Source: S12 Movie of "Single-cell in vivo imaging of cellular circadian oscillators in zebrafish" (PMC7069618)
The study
The authors made a zebrafish line, Tg(nr1d1:VNP), in which the promoter of the clock gene nr1d1 drives a short-lived, nuclear yellow-green fluorescent protein (Venus-NLS-PEST), and use it to follow clock-gene expression in single cells of living larvae.

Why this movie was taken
It is one of six larvae imaged for cell type-specific tracking in the pineal gland. The fish is Tg(nr1d1:VNP) × Tg(xops:nfsB-mCherry); mCherry marks rod-like cells. Green is taken to be the VNP reporter; whether mCherry is displayed is unsure. The same fish, raised in 12 h light/12 h dark, was imaged by two-photon microscopy from the dorsal side every 12 h, at lights-on or lights-off. Seven panels, left to right: 3.5, 4.0, 4.5, 5.0, 5.5, 6.0 and 6.5 days postfertilization. Each panel is an image stack, so the 56 frames appear to step through depth, not time. Stacks were computationally aligned, which probably explains the tilted black edges. No scale or clock given.

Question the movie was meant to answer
How does reporter signal in individual pineal cells compare across ages and times of day, and between rod-like and other cells?

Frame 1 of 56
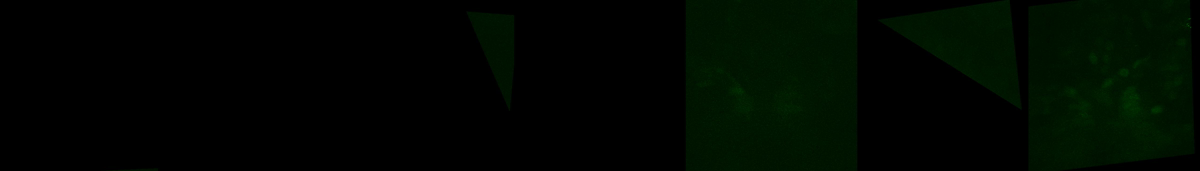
The zebrafish pineal gland, just beneath the skin on top of the brain (skull roof bones form weeks later, PMC5102434), is a small cluster of rod-like and cone-like photoreceptors, projection neurons and supporting cells. Its photoreceptors detect light directly, run their own clocks and release melatonin at night. In each clock, CLOCK–BMAL complexes activate genes including per, cry and nr1d1; PER and CRY then shut the complexes down, while Nr1d1 represses bmal1, and light resets the loop. Venus-PEST is degraded quickly, so each nucleus's VNP signal should follow recent nr1d1 promoter activity. Sampling the same larva at alternating light transitions tests whether individual cells rise and fall daily, whether their baseline climbs with development, and whether rod-like cells differ.

This first plane catches only sparse, weak reporter activity. At 6.5 days, separate oval nuclei hold VNP, as its nuclear localization signal predicts, beside hazier patches that are not yet resolved. At 5.5 days the signal is fainter. These cells may lie at the gland's edge or in neighbouring tissue, and no mCherry identifies them as rod-like. The other ages have little or no aligned image here, so their darkness does not mean silent clocks.

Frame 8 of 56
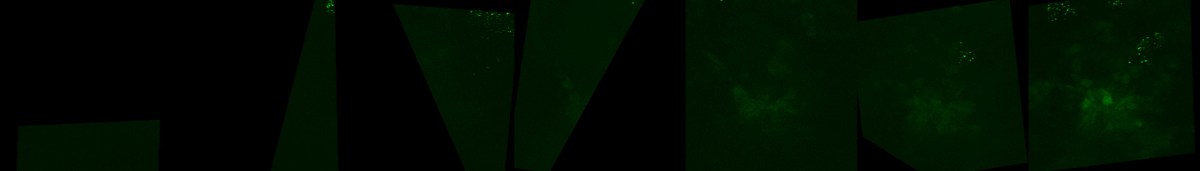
As the optical plane moves through depth, it meets a compact group of cells with active nr1d1 promoters, probably part of the pineal gland. At 6.5 days, rounded nuclei appear between the hazy patches, while the patches themselves persist and spread into dim, elongated profiles around a common centre. The same rosette shows at 6.0 days and part of it at 5.5. The haze is therefore not simply those nuclei out of focus; it may be weakly labelled cell bodies or processes, or other nuclei still blurred. A few nuclei hold much more VNP than their neighbours, so promoter output probably differs between cells, although focus also contributes. Pineal photoreceptors are known to surround a lumen, but the rosette alone does not identify them.

The 6.5-day cluster outshines those at 5.5 and 6.0 days. Because 5.5 and 6.5 days share a clock phase, a rising developmental baseline could contribute, but imperfectly matched depths could too.

Tiny, sharp puncta gathered in patches at several ages look unlike nuclei; they are probably autofluorescent granules in pigment cells, not VNP. No mCherry is evident, so rod-like cells remain unidentified.

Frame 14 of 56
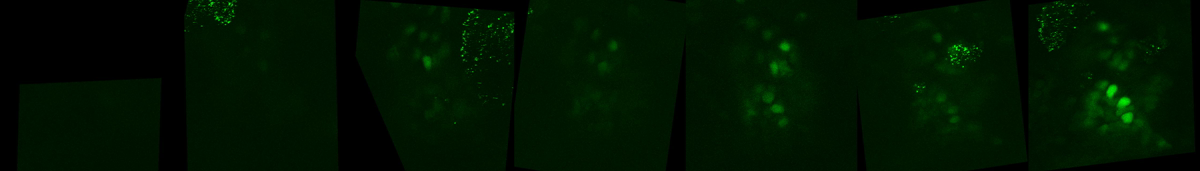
Many pineal cells now resolve as separate nuclei, and their VNP levels suggest that nr1d1 promoter activity rises and falls daily. Nuclei are brighter at 4.5, 5.5 and 6.5 days, which share one clock phase, and dimmer at 4.0, 5.0 and 6.0 days, the opposite phase. The upper nuclei form a similar pattern at 5.0 and 5.5 days, so probably the same cells gained signal over those 12 h. Rapid Venus-PEST turnover would let nuclear signal fall between peaks. Mismatched depth could still mimic part of this alternation.

At 6.5 days, a row of large nuclei greatly outshines its neighbours in the same plane and exceeds the 5.5-day nuclei. This strengthens the case for cell-to-cell differences and for a developmental rise on top of the rhythm.

The granular patches sit differently relative to the nuclei at each age, as expected of overlying pigment cells. The 3.5-day image still covers only the lower part of the field, missing the upper gland, so its lack of cells says little about their clocks. No mCherry identifies rod-like cells.

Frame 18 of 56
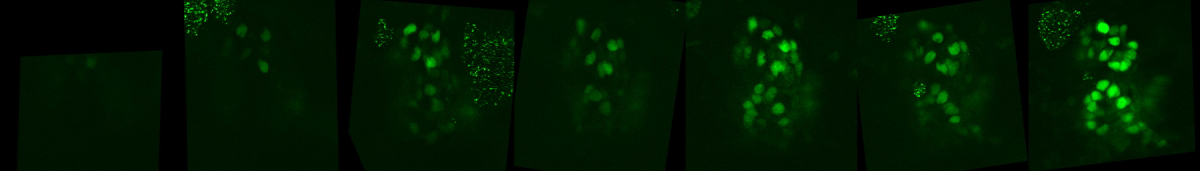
The pineal's nr1d1 promoter activity now appears to climb with development at both clock phases, with a daily swing on top. In this plane VNP rises from 4.0 through 5.0 to 6.0 days, and again from 4.5 through 5.5 to 6.5 days, while the 5.5-day nuclei still outshine those 12 h before and after. Mismatched depth alone would not easily give both trends, though it can still bias individual cells.

The focal plane has reached the main body of the gland, where two neighbouring groups of nuclei resolve at most ages. At 6.5 days, the lower group rings a dark centre, consistent with photoreceptors around a lumen, since nuclear VNP leaves their cytoplasm and outer segments unlabelled.

Many neighbours of the bright 6.5-day row have sharpened and brightened, so my earlier note overstated that difference. Nevertheless, dim nuclei remain beside the brightest upper cell, probably reflecting real heterogeneity. The 4.0-day larva now reveals a few weak nuclei. The 3.5-day image shows only a faint spot, but it still lacks the upper third of the field, where the 4.0-day nuclei lie.

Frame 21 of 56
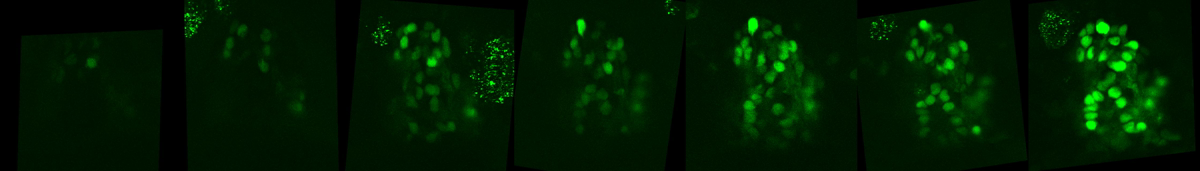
Individual pineal cells appear to keep their own level of nr1d1 output while following the shared daily swing. As the plane deepens, one elongated nucleus at the upper edge of the gland stands out at 5.0, 5.5 and 6.0 days, and a similarly placed one is among the brightest at 6.5. This is probably the same cell. At 5.0 days it shines while its neighbours are dim, so it may have stronger promoter activity or a different phase.

The 3.5-day gland now shows a few weak nuclei, confirming that its cells do express VNP. They are no brighter than at 4.0 days despite sharing the brighter phase, so low early expression probably masks the daily swing, unless depths differ.

At 6.5 days, flattened nuclei stack tightly along one side of the dark centre, as in an epithelial wall. Hazy signal beside the gland is sharpening into deeper cells, perhaps parapineal. Rod-like cells remain unidentified.

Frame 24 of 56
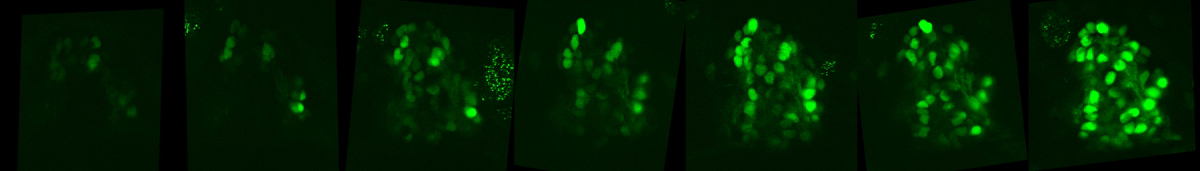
A second group of clock-gene-expressing cells lies beside the main pineal body. The deeper plane turns the earlier haze into discrete, rounded nuclei from 4.0 days onward, with only faint ones at 3.5 days. Their position apart from the gland fits the parapineal or a cluster of pineal projection neurons, but no identity marker is visible.

This group seems to reach strong nr1d1 output early: at 4.0 and 4.5 days its brightest nucleus outshines nearly all cells in the main gland. From 5.0 days it also appears to follow the daily swing, brighter at 5.5 and 6.5 than at 5.0 and 6.0, though focus still affects each comparison.

At 6.5 days, a weakly labelled, tapering cell and a faint fibrous band lie between the two groups. Some VNP probably remains in the cytoplasm, outlining cell bodies and processes, possibly neurites. The elongated upper nucleus at 5.0 days stays bright through several planes, so focus alone is unlikely to explain its strength.

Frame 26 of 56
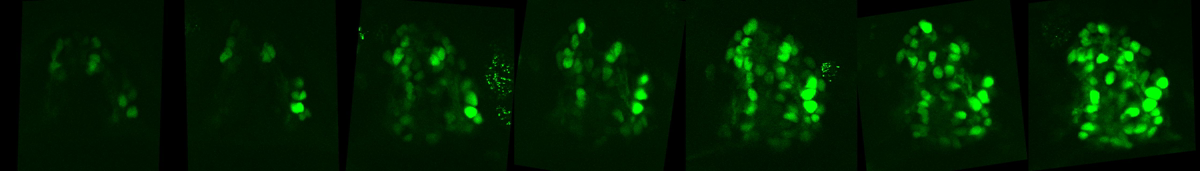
The cells beside the main gland switch on strong nr1d1 output before most pineal cells do. With this plane closer to their centres, two or three weak nuclei resolve at 3.5 days, and by 4.0 days one is intensely labelled, while the main gland is still sparse and dim. Similar rows of two to four bright nuclei recur at later ages, so they are probably the same cells.

The brightest nuclei now look saturated at several ages, including 5.0 and 6.0 days, so my earlier reading of a clear daily swing in this group was too firm. In the main gland, VNP climbs in steps here: it rises several-fold from 4.0 to 4.5 days, is about equal at 5.0, nearly doubles by 5.5 in the upper gland, then barely falls at 6.0. A rise confined to alternate 12 h intervals still fits a daily rhythm carried on a growing baseline.

At 6.5 days the side group's nuclei are larger and rounder than most pineal nuclei, though glare may enlarge them. Faint strands run from the main gland to them, and a tapering cell points their way. These could be neurites, which would suit projection neurons, but parapineal cells remain possible.

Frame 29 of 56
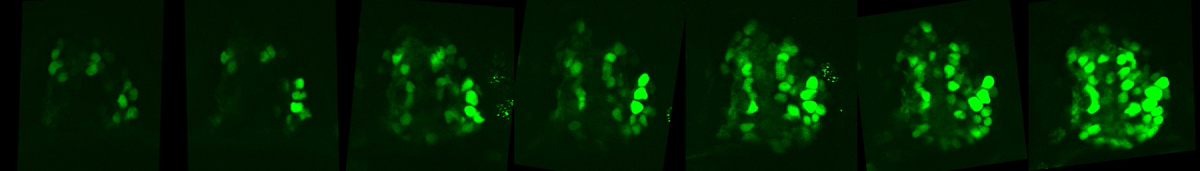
The youngest pineal shows no clear daily fall in nr1d1 output. In this deeper plane, more main-gland nuclei carry VNP at 3.5 days than at 4.0, although individual brightness is similar. That alone does not show an early swing, because the 4.0-day gland also held labelled upper nuclei at shallower levels, where the 3.5-day image was cut off. The side group roughly doubles from 3.5 to 4.0 days, as if its switch-on outweighs any daily fall.

At 6.5 days, the uppermost nuclei drop out of focus while deeper ones align into two columns flanking a dimmer core, as expected of an epithelium around a lumen. On the side away from the side group, a wavy strip recurs from 5.5 to 6.5 days. It is probably two or three elongated nuclei pressed end to end, merged by saturation. A faint mesh beside it may be cytoplasm or processes.

The strands toward the side group fade as nuclei replace them, so they occupy a shallower layer; their neurite identity stays unproven.

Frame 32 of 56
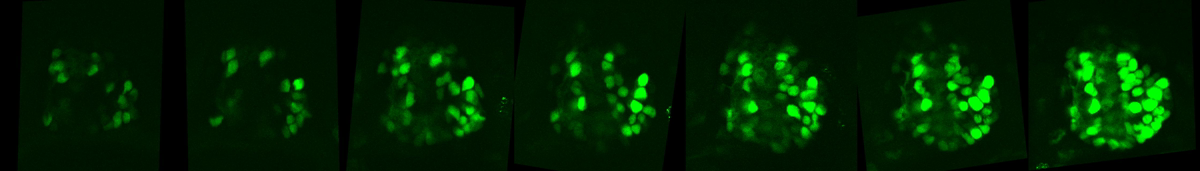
The two groups of clock-gene-expressing cells now look less separate. In this deeper plane, rounded nuclei with intermediate VNP fill the gap between the main gland's nearer column and the side group, most clearly at 5.5 and 6.5 days. My earlier description of a group apart from the gland was therefore too firm: at this depth it may be a densely packed flank of the pineal itself, although abutting parapineal cells remain possible.

The wavy strip at 6.5 days splits into two nuclei, confirming that it was neighbouring cells merged by saturation. The core between the columns stays dim, as expected of a region with few nuclei. At 6.0 days, fine branching strands run along the gland's outer side, probably VNP leaking into cell processes.

At the youngest ages, a nucleus at the gland's lower edge is brighter at 4.0 than at 3.5 days, and the upper nuclei are similar, so growing output still hides any daily fall there.

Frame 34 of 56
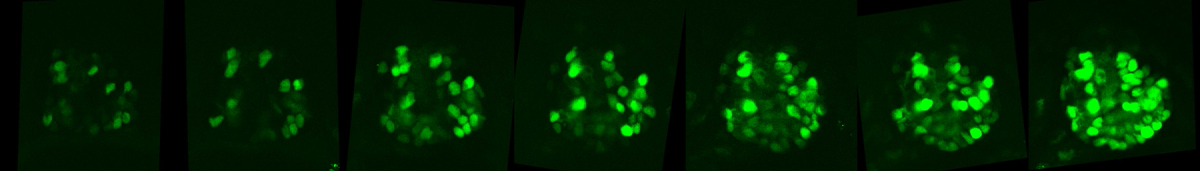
The pineal's cells now look like one continuous, rounded organ, whose nr1d1 output at this depth climbs with age more clearly than it alternates daily. Weakly labelled nuclei along the lower edge help join the main columns to the side group from 4.5 days onward, which strengthens the single-gland reading. Their combined signal is the same at 4.5 and 5.0 days, about a third higher at 5.5, and then rises further at 6.0 and 6.5. These dimmer cells therefore show no dip at the opposite clock phase, probably because the developmental baseline is rising.

One bright nucleus low in the column away from the side group has a likely counterpart at each age from 4.0 days. In this plane it brightens from 4.5 to 5.0 days, so its own switch-on may outweigh any daily fall; later saturation hides any rhythm.

At 6.5 days, the side group's largest nuclei blur as the plane passes them. Some dimmer nuclei contain dark spots, possibly nucleoli excluding VNP. A ring-like profile beside the core could be such a nucleus or faint cytoplasm. Rod-like cells remain unidentified.

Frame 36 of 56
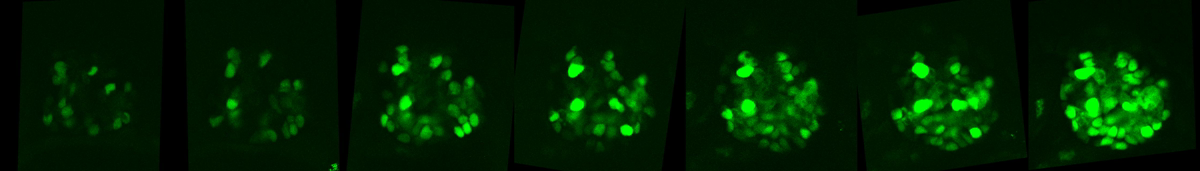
A small set of pineal cells appears to hold high nr1d1 output across both clock phases, while the dimmer majority steps up between 5.0 and 5.5 days without a clear fall by 6.0. In this deeper plane, large, intensely labelled nuclei occupy similar places at 5.0, 5.5, 6.0 and 6.5 days: two in the column away from the side group, and others between the columns and side group or low on that flank. They are probably the same cells, though saturation would hide any rhythm in them. Around them, intermediate nuclei fill more of the gland at 5.5 than at 5.0 days and remain at 6.0, so a rising baseline may mask the daily fall.

The low column nucleus is already bright at 4.0 and 4.5 days here, so depth mismatch probably exaggerated the later switch-on I proposed at frame 34.

At 6.5 days, nuclei along the lower edge sharpen and hazy signal enters the core, suggesting deeper cells below the presumed lumen. The side group becomes a textured mass as its nuclei leave focus. No mCherry identifies the bright cells as rod-like.

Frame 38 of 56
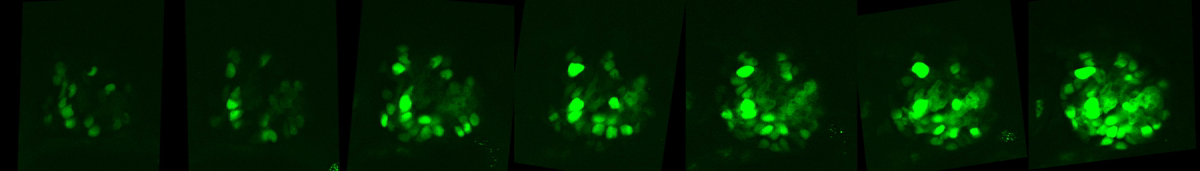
The plane is reaching deeper pineal cells along the gland's lower edge, and their nr1d1 output does not fall at 5.0 days. Three or four nuclei now form a bright row there at 5.0 as well as 4.5 days, agreeing with the steady rise of the dimmer edge cells just above. Dimmer cells elsewhere still fill the gland more at 5.5 than at 5.0 and are not weaker at 6.0, so at this depth any daily swing shows only as an uneven climb.

The low bright "nucleus" in the column away from the side group is really two stacked cells: a second nucleus brightens directly beneath it from 4.0 to 5.5 days, and the pair merges through saturation at 6.5. Their promoters are strongly active at both clock phases from 4.0 days.

At 6.5 days, streaks and a mesh with dark pockets occupy the core and side group. They probably reflect residual VNP in packed cell bodies or processes, blurred with deeper nuclei.

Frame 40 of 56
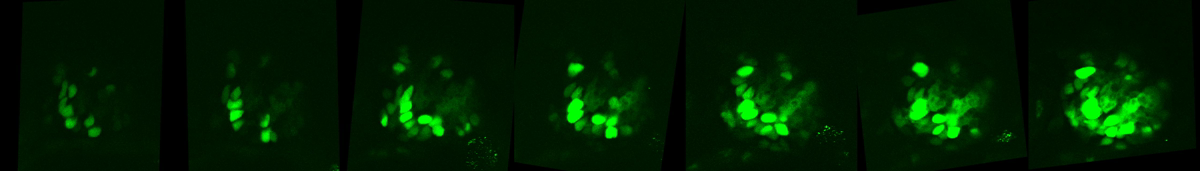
The pineal's strongest nr1d1 promoters now form a compact cluster low in the gland, active at both clock phases. As the plane deepens, the upper nuclei and those on the outer lower edge of the side-group flank dim at most ages, while the low cluster stays bright or brightens. From 4.5 to 6.0 days it keeps a similar arrangement of three or four nuclei, probably the same cells; at 6.5 days two of its nuclei fuse through saturation. The stacked column nuclei and the low cells are brighter at 4.0 than at 3.5 days, supporting a developmental rise that outweighs any daily fall in these cells.

The side group's remaining signal forms oblique streaks at 5.0 and 5.5 days and rimmed dark pockets at 6.5. The pockets persist through successive planes, so they are probably real spaces or unlabelled cell parts outlined by cytoplasmic VNP.

Granular patches strengthen beside the gland at 4.5 and 5.5 days, so not all pigment cells overlie it, as I first suggested.

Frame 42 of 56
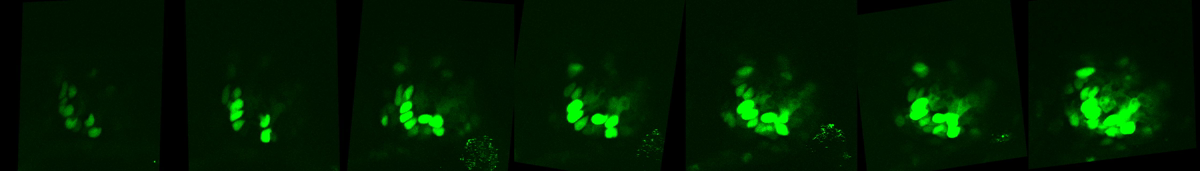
The strongest pineal nr1d1 expressers persist at depth while weaker cells drop out of focus, leaving an L-shaped set: the column away from the side group plus the low cluster. One low cell, an oval nucleus facing the column, is intense from 4.5 days onward but has no clear counterpart at 3.5 or 4.0 days through these planes. Its promoter probably switched on strongly between 4.0 and 4.5 days, unless it lies deeper at the younger ages.

At 6.5 days, an oblique band brightens until it joins the low cluster to a ring-like profile in the side group. Enough VNP probably escapes the nuclei to fill a cell body or process, but stacked, saturated cells could also merge into this shape. If it is a process, it could be a neurite or a photoreceptor's extension.

The rounded mesh in the core persists, so this region is not simply empty lumen; it may contain cytoplasm or photoreceptor segments.

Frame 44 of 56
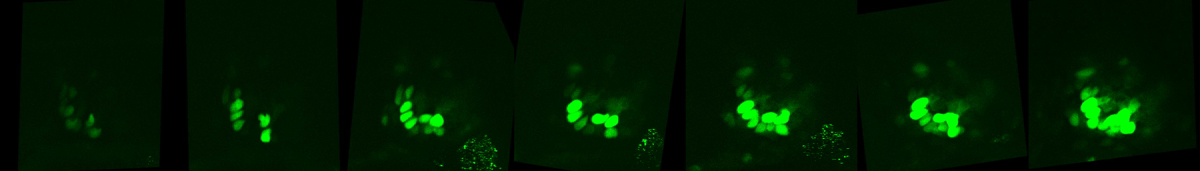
The band toward the side group at 6.5 days now looks more like several strongly expressing pineal cells stacked at different depths than one long process. Over these planes its base broadens and saturates against the low cluster, while its outer end and the ring-like profile blur and dim. A nucleus also brightens at the upper, side-group end of the low cluster at 5.5 days, and one sits in a similar place at 5.0, so this is probably a recurring cell. My frame 42 suggestion of a cell process is therefore weaker, though a short one could still be present.

The core mesh fades along with the upper nuclei, placing its cytoplasm or photoreceptor segments mainly above this level.

At 4.0 days the column and low pair stay bright, yet the intense oval cell of 4.5 days still has no clear counterpart, modestly supporting its later switch-on. The 3.5-day nuclei dim nearly everywhere, so that stack is probably leaving its labelled cells sooner, and its weakness cannot be read as low promoter activity alone.

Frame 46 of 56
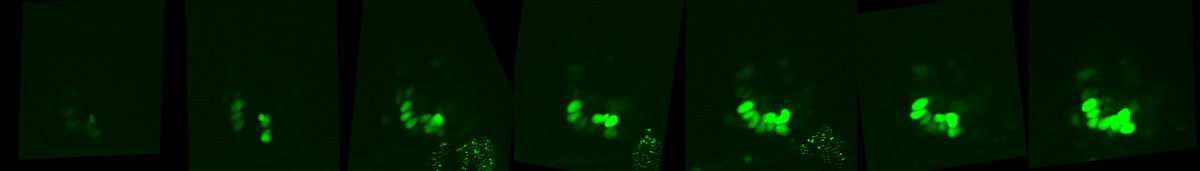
The strongest pineal expressers now separate into individual cells, each apparently with its own nr1d1 output. As the plane passes below the brightest level, the fused column at 6.5 days splits into three stacked nuclei, the upper one brightest. A three-nucleus column also appears at 4.0 days, so these may be the same cells, although they need not keep the same ranking. The low cluster at 6.5 days regains rounded outlines along its lower edge while its centre stays saturated. The band toward the side group shrinks to a peaked, nucleus-like end as its outer part fades, which further favours stacked cells over a long process.

At 4.0 days, the upper low nucleus is notched, perhaps two abutting nuclei. It lies where the 4.5-day oval cell's side-group neighbour sits, not at the oval cell's own place, which has stayed near background through these planes. The later switch-on of that cell therefore remains likely, though a small shift of the cell cannot be excluded.

The core mesh has nearly gone. Dimming at every age follows depth, not the clock.

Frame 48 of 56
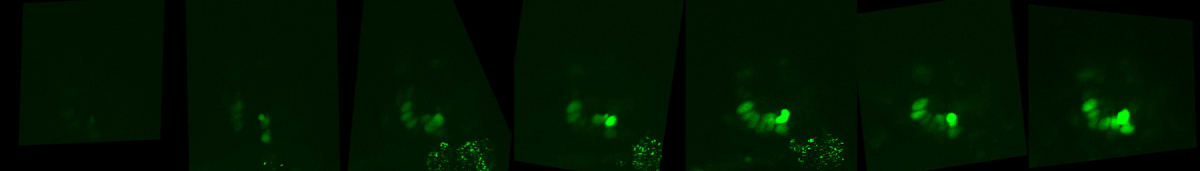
One pineal cell at the side-group end of the low cluster probably has the strongest nr1d1 output at this depth, rather than the cluster being uniformly strong. As the plane leaves these cells and glare falls, the 6.5-day cluster resolves into two weaker nuclei, one intense nucleus with a peaked upper end, and another beneath it. Similarly placed nuclei stay brightest at 5.0, 5.5 and 6.0 days, which supports a recurring cell active at both clock phases, though it may simply lie deepest. The peak could be an abutting nucleus or a short process.

The column nuclei, now unsaturated, brighten at every step from 4.0 to 6.5 days, roughly quadrupling above background overall. They therefore show a developmental rise and no daily alternation here, although fading focus makes this weak evidence.

Granular patches spread as nuclei dim and begin to appear at 4.0 days, placing some probable pigment cells beside the gland's deeper levels.

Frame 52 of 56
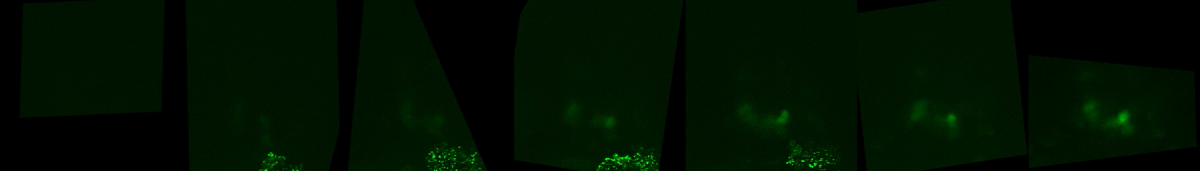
The plane is leaving the floor of the pineal's labelled cell cluster, and no new nuclei with strong nr1d1 output come into focus beneath it. VNP fades together at every age, with 3.5 days already blank, so this dimming reflects depth rather than the clock.

The dominant low cell at 6.5 days drops below saturation and shows as one tapered oval whose peak fades along with its body. This favours a single elongated nucleus over an added neighbour or process. At 5.5 days, however, the hooked outline persists without saturation, so two abutting nuclei remain likely there. The dominant cell blurs along with its neighbours yet stays brightest, which modestly supports truly strong promoter output over its simply lying deepest.

Granular patches stay sharp from 4.0 to 5.5 days and spread at 4.0 and 5.0 as the nuclei blur, confirming that they belong to separate cells, probably pigment cells flanking the gland's base.

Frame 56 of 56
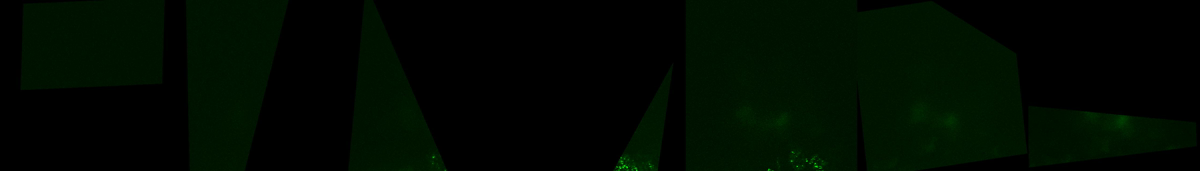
The labelled pineal cells now lie above the focal plane, and no deeper group with strong nr1d1 output appears beneath them. The column and low cluster persist only as two soft hazes at 5.5, 6.0 and 6.5 days, fading too gradually through depth to reveal any clock change. At 5.0 days both hazes were still dimming when the aligned image ran out, so their final absence says nothing about promoter activity. The low cell's lead over the column narrows at 5.5 and 6.0 days, so my frame 52 inference that its persistence reflected exceptional output was too strong.

Probable pigment granules stay sharp at 5.5 days below the nuclei, while their loss at 4.0 days is mainly cropping.

Across the stack, the best-supported patterns are differences between cells and a developmental rise in VNP that comes in steps. Unsaturated cells brighten strongly from 5.0 to 5.5 and from 6.0 to 6.5 days, but hold or dip only slightly from 4.5 to 5.0 and from 5.5 to 6.0. A daily rhythm on a growing baseline would give this pattern; saturation may hide it in bright ones. Without visible mCherry, rod-like cells cannot be compared with others here.

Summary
Pineal photoreceptors carry their own light-reset clocks. CLOCK–BMAL activates nr1d1, PER and CRY shut it off, and short-lived nuclear VNP should report recent promoter activity. The movie steps through the same gland at seven ages, so change between frames is depth and change between panels is age.

At 3.5 days only weak nuclei are labelled. By 4.0 days a few cells beside the main group, in the outer column and low in the gland are strongly active (frames 24, 34, 44). More cells carry VNP at 4.5 days, and from 5.5 to 6.5 days a rounded gland of many labelled nuclei surrounds a dimmer core (frame 34). VNP climbs with age in steps: total signal roughly triples from 4.0 to 4.5 days, is flat to 5.0, nearly doubles to 5.5, is flat to 6.0 and nearly doubles again to 6.5. By frame 56 the plane has left the gland.

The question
The movie answers this partly. Across ages, VNP rises clearly, and individual cells differ at every age (frames 24 and 34). Across times of day, nearly all matched unsaturated cells brighten from 5.0 to 5.5 and 6.0 to 6.5 days, by about 1.8-fold, whereas their median falls about 16% from 4.5 to 5.0 and barely changes from 5.5 to 6.0. Only the shallow planes show a clean alternation (frames 14 and 18); deeper cells mostly rise and hold (frames 34–38). A daily rhythm on a growing baseline explains this best. In the study's two-hourly series from 5.0 days (Movie S17, another larva), pineal signal about doubles over 12 h and returns within 22 h; in one larva raised in constant darkness (Movie S19) the steps are weaker and no fall appears. The panels align to within about a nucleus from 4.5 days onward, so depth mismatch is unlikely to create the steps, but saturation (frame 44) hides rhythms in the brightest cells. The labels do not say which phase is lights-on. Rod-like cells cannot be compared with others, because no mCherry is visible in any frame.

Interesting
1. Strong expression begins in scattered cells, in the side group and low in the gland by 4.0 days, before most others (frames 24, 44). One low cell, near background at 4.0 days, is saturated by 4.5 (frame 42). Early cells may mature sooner or be a distinct type. I am moderately confident in the pattern, not the cause. Birth-dating combined with rod, cone and projection-neuron markers would test this.

2. An elongated upper nucleus shines at 5.0 days beside dim neighbours (frame 24), and low cells stay intense at both phases (frame 44). They could have high baselines, shifted phases or slower VNP loss. I am fairly sure they differ, but not why. Unsaturated imaging every two hours, beside a stable nuclear reporter, would separate these.

3. Faint mesh and strands fill the core and edges at 6.0 and 6.5 days (around frames 32–40). Strong expressers may leak VNP into cytoplasm or processes, though out-of-focus glare could contribute. My confidence is low. Membrane and outer-segment markers would show whether these are neurites, photoreceptor parts or blur.

